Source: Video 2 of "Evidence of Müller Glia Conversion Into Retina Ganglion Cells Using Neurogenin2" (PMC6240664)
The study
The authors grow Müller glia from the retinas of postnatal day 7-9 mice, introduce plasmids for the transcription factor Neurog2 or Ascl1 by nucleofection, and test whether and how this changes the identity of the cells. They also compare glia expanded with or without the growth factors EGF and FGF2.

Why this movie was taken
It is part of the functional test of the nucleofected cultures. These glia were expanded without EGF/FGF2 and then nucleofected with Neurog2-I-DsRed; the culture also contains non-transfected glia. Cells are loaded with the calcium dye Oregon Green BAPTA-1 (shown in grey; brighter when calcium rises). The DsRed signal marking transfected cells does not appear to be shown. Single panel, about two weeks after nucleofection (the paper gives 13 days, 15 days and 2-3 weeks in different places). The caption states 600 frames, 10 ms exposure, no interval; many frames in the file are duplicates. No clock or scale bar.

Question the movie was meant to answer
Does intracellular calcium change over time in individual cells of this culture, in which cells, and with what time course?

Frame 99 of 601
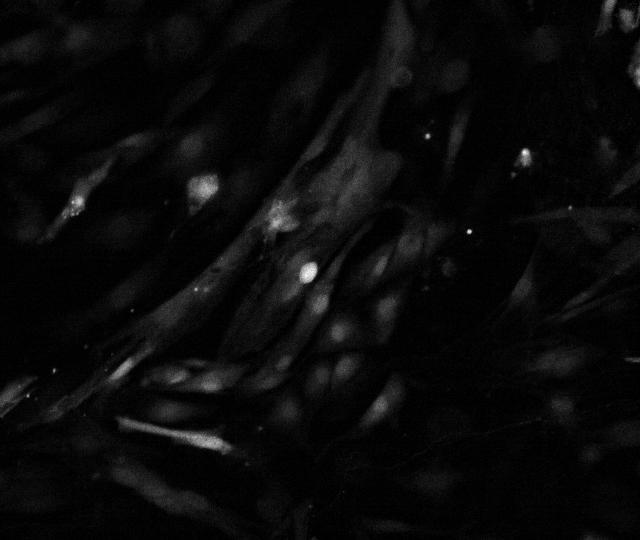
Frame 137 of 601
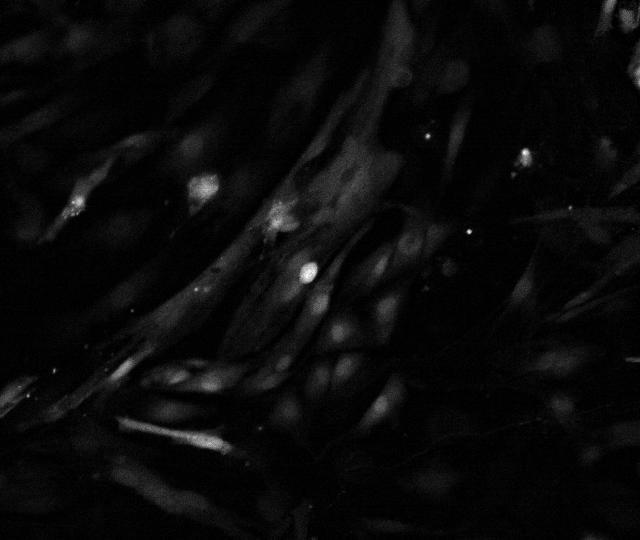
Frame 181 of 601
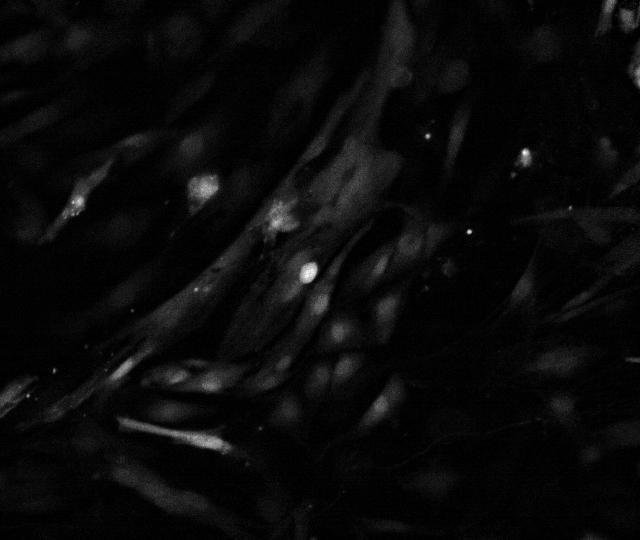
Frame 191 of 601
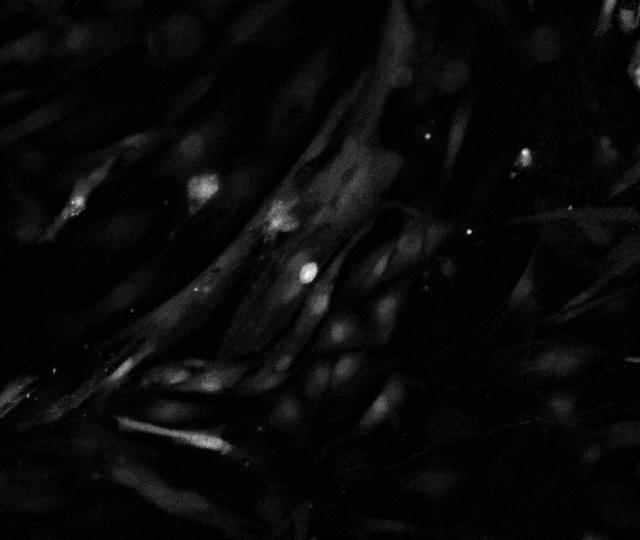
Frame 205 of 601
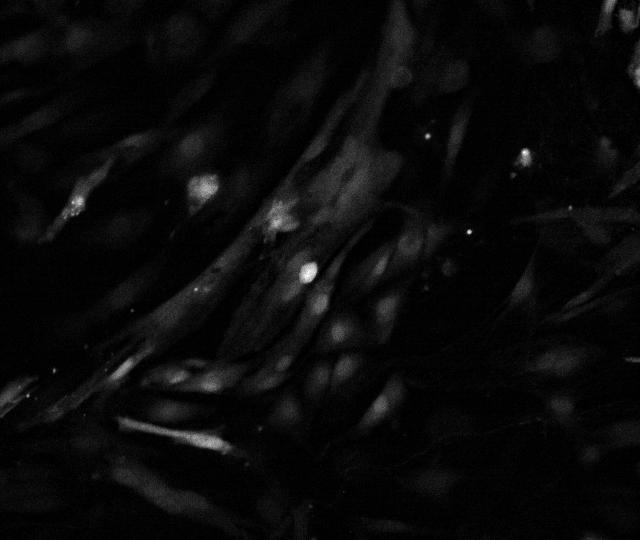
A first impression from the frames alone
One embedded cell shows two abrupt, almost identical calcium events in a culture expanded without EGF/FGF2. Seen: the body brightens by nearly 30% and the swelling by about 20% in the same frames (93-97). Both do so again at 343-347 with nearly the same peaks, while the adjoining glia change by about 1% at most. Established: abrupt entry with slower decay is typical of voltage-gated calcium entry during spikes, whereas IP3-driven glial rises usually build more slowly. Inference: the cell is probably excitable and fires spontaneously, giving a similar spike or short burst each time. Whether Neurog2 converted it is unknown without DsRed; a surviving retinal neuron is the main alternative.

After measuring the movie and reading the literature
The paper's own converted cell firing twice
The small embedded cell really does show two sudden, near-identical calcium rises, but it is the Neurog2-transfected neuron-like cell that the paper itself marks with a red arrow and plots in Figure 4.

What could not be tested comes first: there is no voltage recording, channel block or control-plasmid calcium movie, so the cause of these events is inferred from speed alone.

Müller glia given Neurog2 should, if they become neurons, become excitable. The first reader noticed one dim cell among broad glia that lights up twice. It is real: 2 of 2 events, in one cell. The body is flat to frame 91, reaches +27% by frame 97 and peaks at +30%; at frames 343-347 it does so again, to +31% of the original level. A swelling on the same line rises in the same frames by 19% and 18%. None of 32 other regions steps like this; the best scores 4.6, against 23.5 for the body. Drift, flicker and saturation do not explain it. 'Almost identical' holds for the peaks; the second step is smaller because it starts above the original baseline.

The source paper already shows it. Figure 4C,D marks this cell, which is DsRed-positive once the two panels are aligned. Figure 4F plots two jumps at about 6.9 and 9.4 s. The movie's onsets lie 250 frames apart and fit the last six seconds of that plot. Both steps in Video 1 fit Figure 4E with the same offset. The caption points viewers to this cell.

The authors also offer the same interpretation, voltage-gated calcium entry, and report fast events in 13 of 18 such cells. I put it at about 75% here. Fast simultaneous onset and slower decay support it. Against it, the second arrowed DsRed cell stays silent, and one glial rise in Video 1 takes about 0.5 s, quicker than the paper's glial criterion of over 1 s though far slower than this cell. An untransfected surviving neuron is excluded by DsRed. A plasmid-carrying leftover neuron or progenitor is not, though nearly all cells in these cultures are CRALBP-positive and control-plasmid cells show no neuronal tubulin.

The nearest independent result is Neurog2-converted cortical astroglia, imaged with the same dye, whose transients were abolished by a glutamate-receptor blocker; converted human mesenchymal cells are also similar. What I did not see in the passages read is that the swelling recovers about twice as fast as the body in both events. That fits a small compartment or a second coupled cell, and rests on one example. The finding is correct but is the paper's intended result.

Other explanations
1) Untransfected surviving neuron: excluded, as the cell is DsRed+. A carried-over neuron or progenitor that took up plasmid: about 10%, not tested for this cell. Against it: near-100% CRALBP+ cultures (Figure 1B), 21 days of expansion then dissociation, and no TUBB3+ cells detected with control plasmid (Figure 2E). For it: 66% BrdU+, 35% PAX6+ cells before reprogramming (approximate readings of Figure 1D) show proliferating, partly progenitor-like cultures.
2) Non-voltage-gated release, e.g. IP3 or ryanodine stores: about 15%; disfavoured by onset speed only, not excluded.
3) Focus, drift, flicker, splice or debris: under 1%.
4) Two touching DsRed+ cells rather than one cell with a swelling: about 25%; a bridging process and simultaneous onset fit either. Figure S1C shows most Neurog2 iNs are uni- or bipolar, which is compatible but not decisive.

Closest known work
PMC6240664 (source, passages and figures opened): same cell, same events, same interpretation; nothing of the claimed finding is left as new. PMC2872647 (passages opened): nearest independent result; Neurog2-reprogrammed cortical astroglia, same dye, spontaneous synchronous transients abolished by CNQX, transients in 63.8% of 47 neurons, with action potentials and fate mapping; differs in tissue and in testing synaptic dependence. PMC6003093 (passages opened): Oregon Green BAPTA-1 at about 10 ms in human umbilical cord mesenchymal cells given Sox2 plus Neurog2 or Ascl1; fast transients, 1.1% change with control plasmids; differs in cell source and in co-cultured hippocampal neurons. PMC10724232 and PMC9683702: search results only, not opened. Left over: the swelling's faster decay, one cell, two events.

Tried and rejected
Drift, flicker, saturation and repeated frames rejected. Other fast-firing cells: 0 of 32 regions, while the same step measure finds the body and swelling; the blind search also finds the known iN in Video 1. The other DsRed+ cell, iN #2, shows no step (at most 0.6%), so 1 of the 2 arrowed DsRed+ cells fires. Glia are not all quiet: 1 of 32 regions, (197,362), falls 29%. A thin process brightening in the averaged map is weak as a trace (2.7 and 4.3 SD) and I do not rely on it. Exact rise time is unresolved: only every second frame was available. My first free-offset claim that recovery differed between events is dropped as model-dependent.

